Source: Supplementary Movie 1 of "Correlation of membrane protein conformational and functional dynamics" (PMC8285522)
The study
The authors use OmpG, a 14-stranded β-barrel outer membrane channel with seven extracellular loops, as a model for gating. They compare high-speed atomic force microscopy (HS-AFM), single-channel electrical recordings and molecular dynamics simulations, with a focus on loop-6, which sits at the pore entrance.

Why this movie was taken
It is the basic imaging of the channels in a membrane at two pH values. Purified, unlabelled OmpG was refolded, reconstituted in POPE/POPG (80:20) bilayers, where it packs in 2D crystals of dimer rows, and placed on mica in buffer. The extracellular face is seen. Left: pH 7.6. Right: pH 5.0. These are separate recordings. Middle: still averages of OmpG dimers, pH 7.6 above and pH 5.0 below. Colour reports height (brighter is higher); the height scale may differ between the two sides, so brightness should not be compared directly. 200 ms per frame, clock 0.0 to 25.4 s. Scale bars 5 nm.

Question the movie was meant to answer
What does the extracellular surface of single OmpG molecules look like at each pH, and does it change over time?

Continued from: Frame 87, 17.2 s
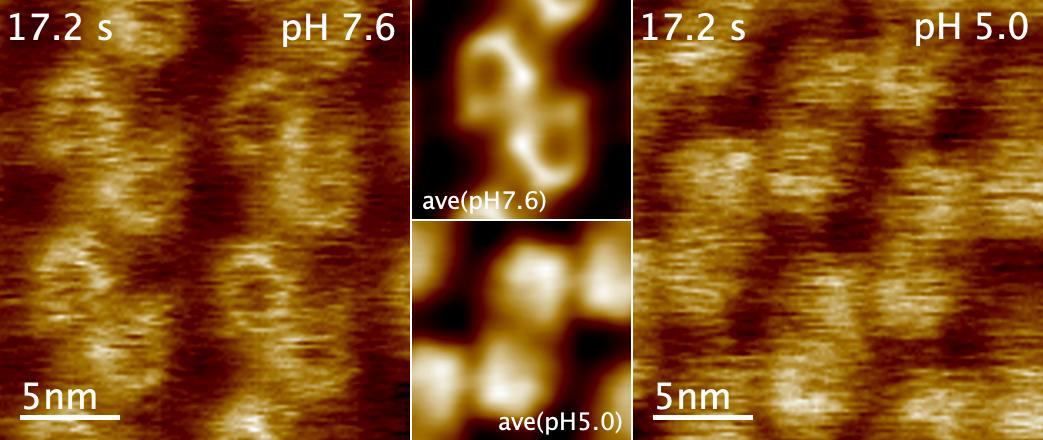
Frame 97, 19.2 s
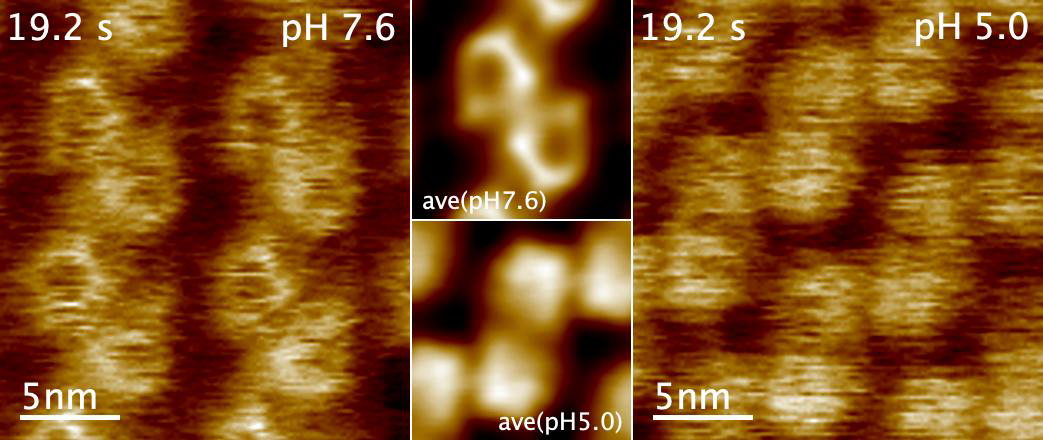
One neutral-pH channel loses its entrance for about 1.2 s and then regains it, longer than the one- or two-scan fillings seen in other channels. At pH 7.6 the lower left dimer's upper member has a ring at 17.2 s, narrows from 17.4 s, is crossed by high streaks at 17.8 s, shows a faint low at 18.0 s and is mostly filled at 18.2 and 18.4 s. A small low returns by 18.6 s, and the entrance is clear at 18.8 and 19.2 s. Its right-hand neighbour, on the same scan lines, keeps a clear low at 17.8 and 18.2 s, so a general loss of tracking does not easily explain the change. A loop that repeatedly moved over the pore could produce it, and this is the best candidate so far for gating-like motion. The partial low at 18.0 s speaks against one unbroken closure, and local noise remains possible. At 19.2 s the lower right dimer's lower member also shows a crest curving around a low.

At pH 5.0 the central molecules' uneven, elongated tops become rounder mounds by 19.2 s, closer to their average. None gains a lasting opening, so the covering loops probably shift without leaving the entrance.

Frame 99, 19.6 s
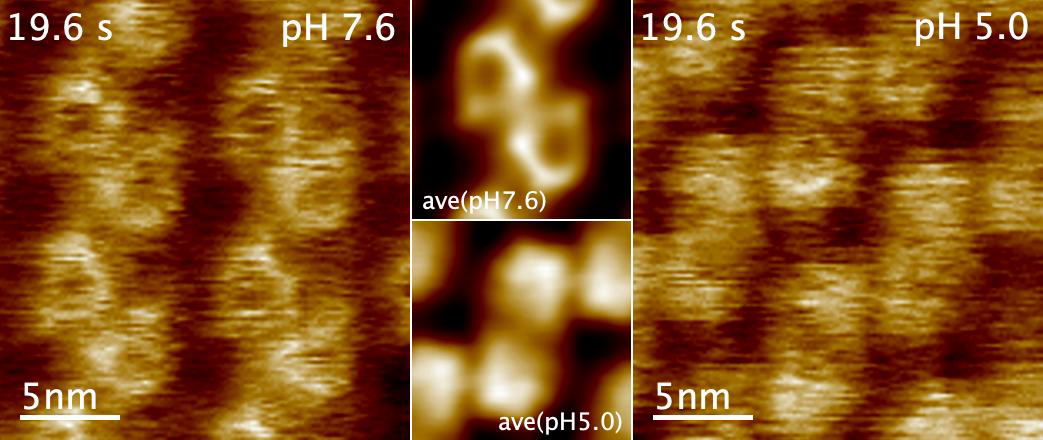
Over these 400 ms the neutral-pH channels stay around the open form while the height of their rims shifts. At pH 7.6 the upper left dimer's upper member has a low centre inside a broad, faint rim at 19.4 s, then a high patch at the end away from its partner at 19.6 s, with the low still beside it. The lower left one also becomes highest at that end, narrows at 19.4 s and has a clear ring again at 19.6 s. The rim can therefore vary without the entrance filling, probably because loops move on a fixed barrel, though noise also changes apparent height.

At pH 5.0 the right-central molecule's even mound is highest along its lower edge at 19.4 s and becomes lower and patchy by 19.6 s, while its left neighbour, on the same scan lines, becomes more prominent. That contrast argues against a general loss of tracking, but local noise remains possible. Another molecule shows a curved ridge in the last scan only, without a full rim, so reopening is not shown.

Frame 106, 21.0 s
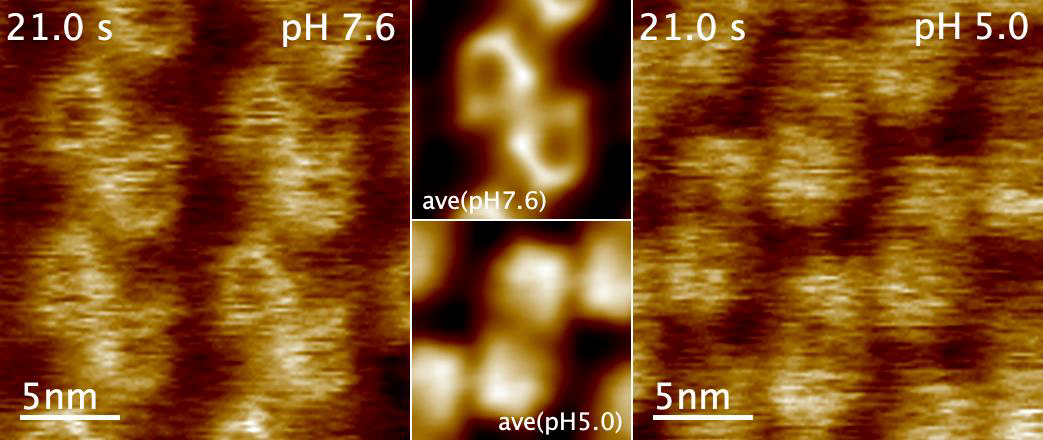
The acid-closed channel that showed a curved ridge now settles back into a filled mound, so the ridge was a passing variation in its cover rather than the start of reopening. At pH 5.0 the ridge is weaker by 19.8 s, a compact high patch appears at 20.0 s, and from 20.4 s the top broadens into the rounded dome seen at 21.0 s. Averaged over these scans, its highest part stays on the side where the ridge lay, so its loops probably fluctuate around one arrangement that blocks the entrance, although noise can also redistribute the height. Its right-hand neighbour, prominent at 20.4 s, looks lower at 21.0 s but gains no rim.

At pH 7.6 the lower right dimer's upper member is streaked at 20.4 s, has a clear ring at 20.6 and 20.8 s, and keeps a smaller low at 21.0 s. The lower left and upper left entrances are also streaked at 20.4 s, so poorer tip tracking explains this better than shared closure. At 21.0 s the upper members of the lower left and upper right dimers both fill, while the upper left one keeps a deep low. Separate loop movements fit that pattern, but one scan is too brief to call gating.

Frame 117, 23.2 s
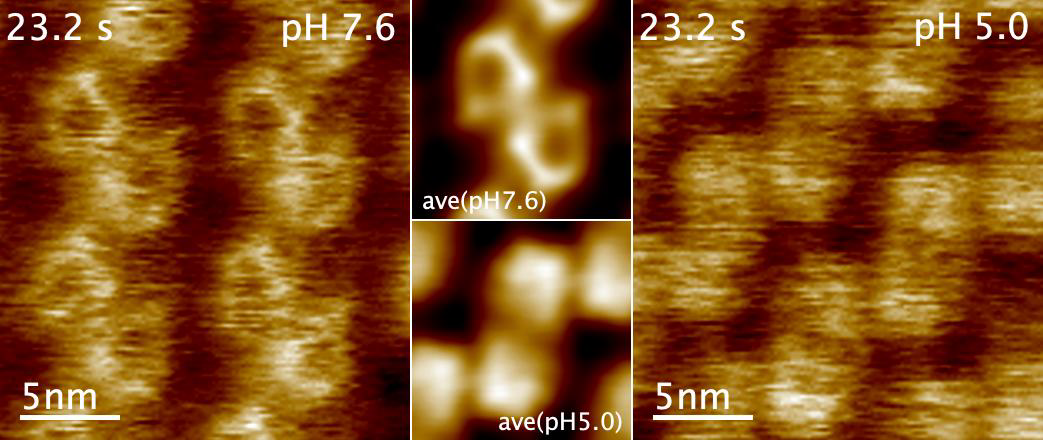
The acid-closed channel that had settled into a dome at 21.0 s keeps fluctuating without uncovering its entrance, and its height returns to the same side. At pH 5.0 its top is patchy at 21.4 s, highest in its lower half at 21.8 and 22.0 s, rounded again at 22.4 s, and lower and uneven by 23.2 s. The lower half is also its highest part when these scans are averaged, and similarly oriented neighbours share this crest, so the cover probably has a preferred loop arrangement with motion or noise on top. To its right, another molecule's ridge curves around a slight dip at 23.2 s, in one scan only, so reopening is not shown.

At pH 7.6 the lower left dimer's upper member, filled at 21.0 s, shows a low by 21.4 s, so that was no lasting closure. By 23.2 s both upper dimers' upper members have clear entrances, with crests running toward their partners as in the average. The lower right one has a clear ring at 22.8 s, then is partly crossed by streaks at 23.2 s, which could be loop motion or noise.

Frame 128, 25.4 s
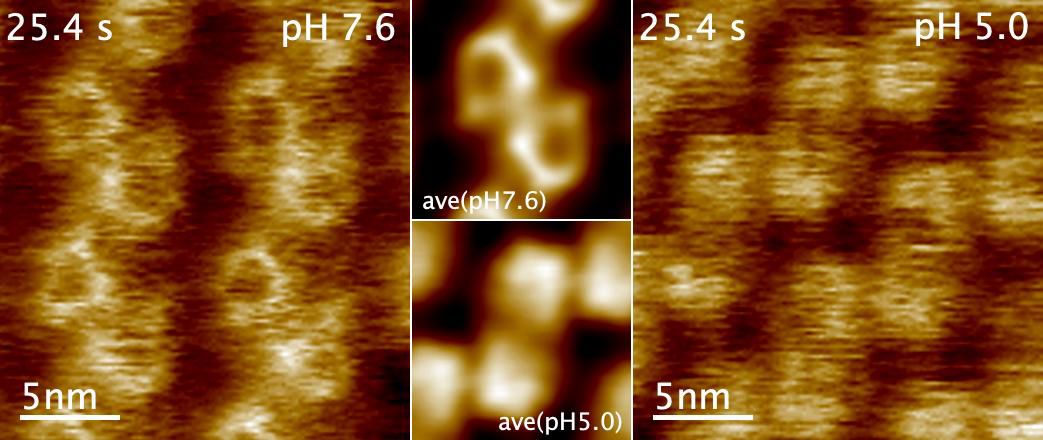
Over the full 25 s, OmpG channels fluctuate around an open surface at neutral pH and a covered one in acid, and no molecule makes a lasting switch. At pH 7.6 the upper left dimer's upper member is faint at 24.4 s while both lower dimers' upper members have clear rings; its ring returns by 24.6 s. The lower left one is streaked at 24.8 s and keeps only a faint low at 25.0 s, while its right-hand neighbour, on the same scan lines, stays open in both; both are open at 25.4 s. Independent loop motion fits this, though local noise could too. The upper left dimer's lower member now also shows a rim around a low.

At pH 5.0 one molecule near the centre rises into a broad mound at 24.0 s, carries a streaked ridge at 24.6 s, on the side where its crest usually lies, and is rounder and lower by 25.4 s, never gaining a central low. Acid therefore probably favours a covered loop arrangement without freezing it. Because each recording holds pH constant, the transition itself is not seen, and loop-6's part rests on other evidence.

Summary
OmpG is a monomeric β-barrel porin whose rigid wall surrounds one wide pore capped by flexible loops. One pair of crystal structures shows loop-6 clear of the pore near pH 8 and folded across it at pH 5.6 (PMC13729952); whether a histidine pair drives this is disputed (PMC5727033). Here, the pH 7.6 channels kept returning to an open form: a lopsided rim around a low centre, with the centre lower than the rim in at least 98% of scans of each of the eight complete channels. Their entrances sometimes filled or broke up, usually for one or two scans, then came back; one filled at 11.2 s and was open again at 11.4 s. The longest loss ran from about 17.4 to 18.6 s in one channel, with a partial low in between. At pH 5.0 the channels stayed filled mounds without a lasting opening; their tops flickered, but the average crest kept its place. The barrels held their lattice positions, so the loops probably fluctuate around an arrangement set by pH, though scan noise contributes to the flicker.

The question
The movie answers the question partly. It clearly shows the usual surface at each pH: an open, asymmetric entrance at pH 7.6, as at 3.0, 17.2 and 25.4 s, and a covered one at pH 5.0 in the same frames. These match the averages, and no molecule makes a lasting switch in 25 s. Whether the surface truly changes in between is less certain. The depth of an entrance in one scan says almost nothing about the next, so the fluctuations are either faster than 200 ms or noise, and millisecond gating is too fast to follow. The movie cannot identify loop-6, measure current or show the transition itself, because pH is constant in each recording.

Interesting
First, the neutral rim's crest keeps its place on the side leading to the dimer partner, at 8.0 and 23.2 s. That side may hold taller or stiffer loops, or be steadied by lattice contacts. I am confident of the asymmetry, but not its cause. Imaging isolated channels and loop-deletion mutants would test both ideas.

Second, neighbours on the same scan lines can differ: at 17.8 and 18.2 s one entrance is filled while the next stays open, and across the movie the entrance depths of different channels are almost uncorrelated, even between dimer partners. This fits independent gating, with low to moderate confidence because local noise is also independent. Holding the tip over one pore for faster height readings, and comparing a mutant with loop-6 pinned open, would help.

Third, the acid cover is lopsided too. Four molecules of the same lattice orientation are higher on the same side in at least 98% of scans, while those of the opposite orientation have a more central crest. The closed state may therefore have one preferred loop arrangement rather than many. I am confident that the crest is fixed, but not of its cause, because the difference between orientations suggests that scan direction shapes it as well. Repeat scans at lower force and with a rotated scan direction would separate loop structure from tip effects.

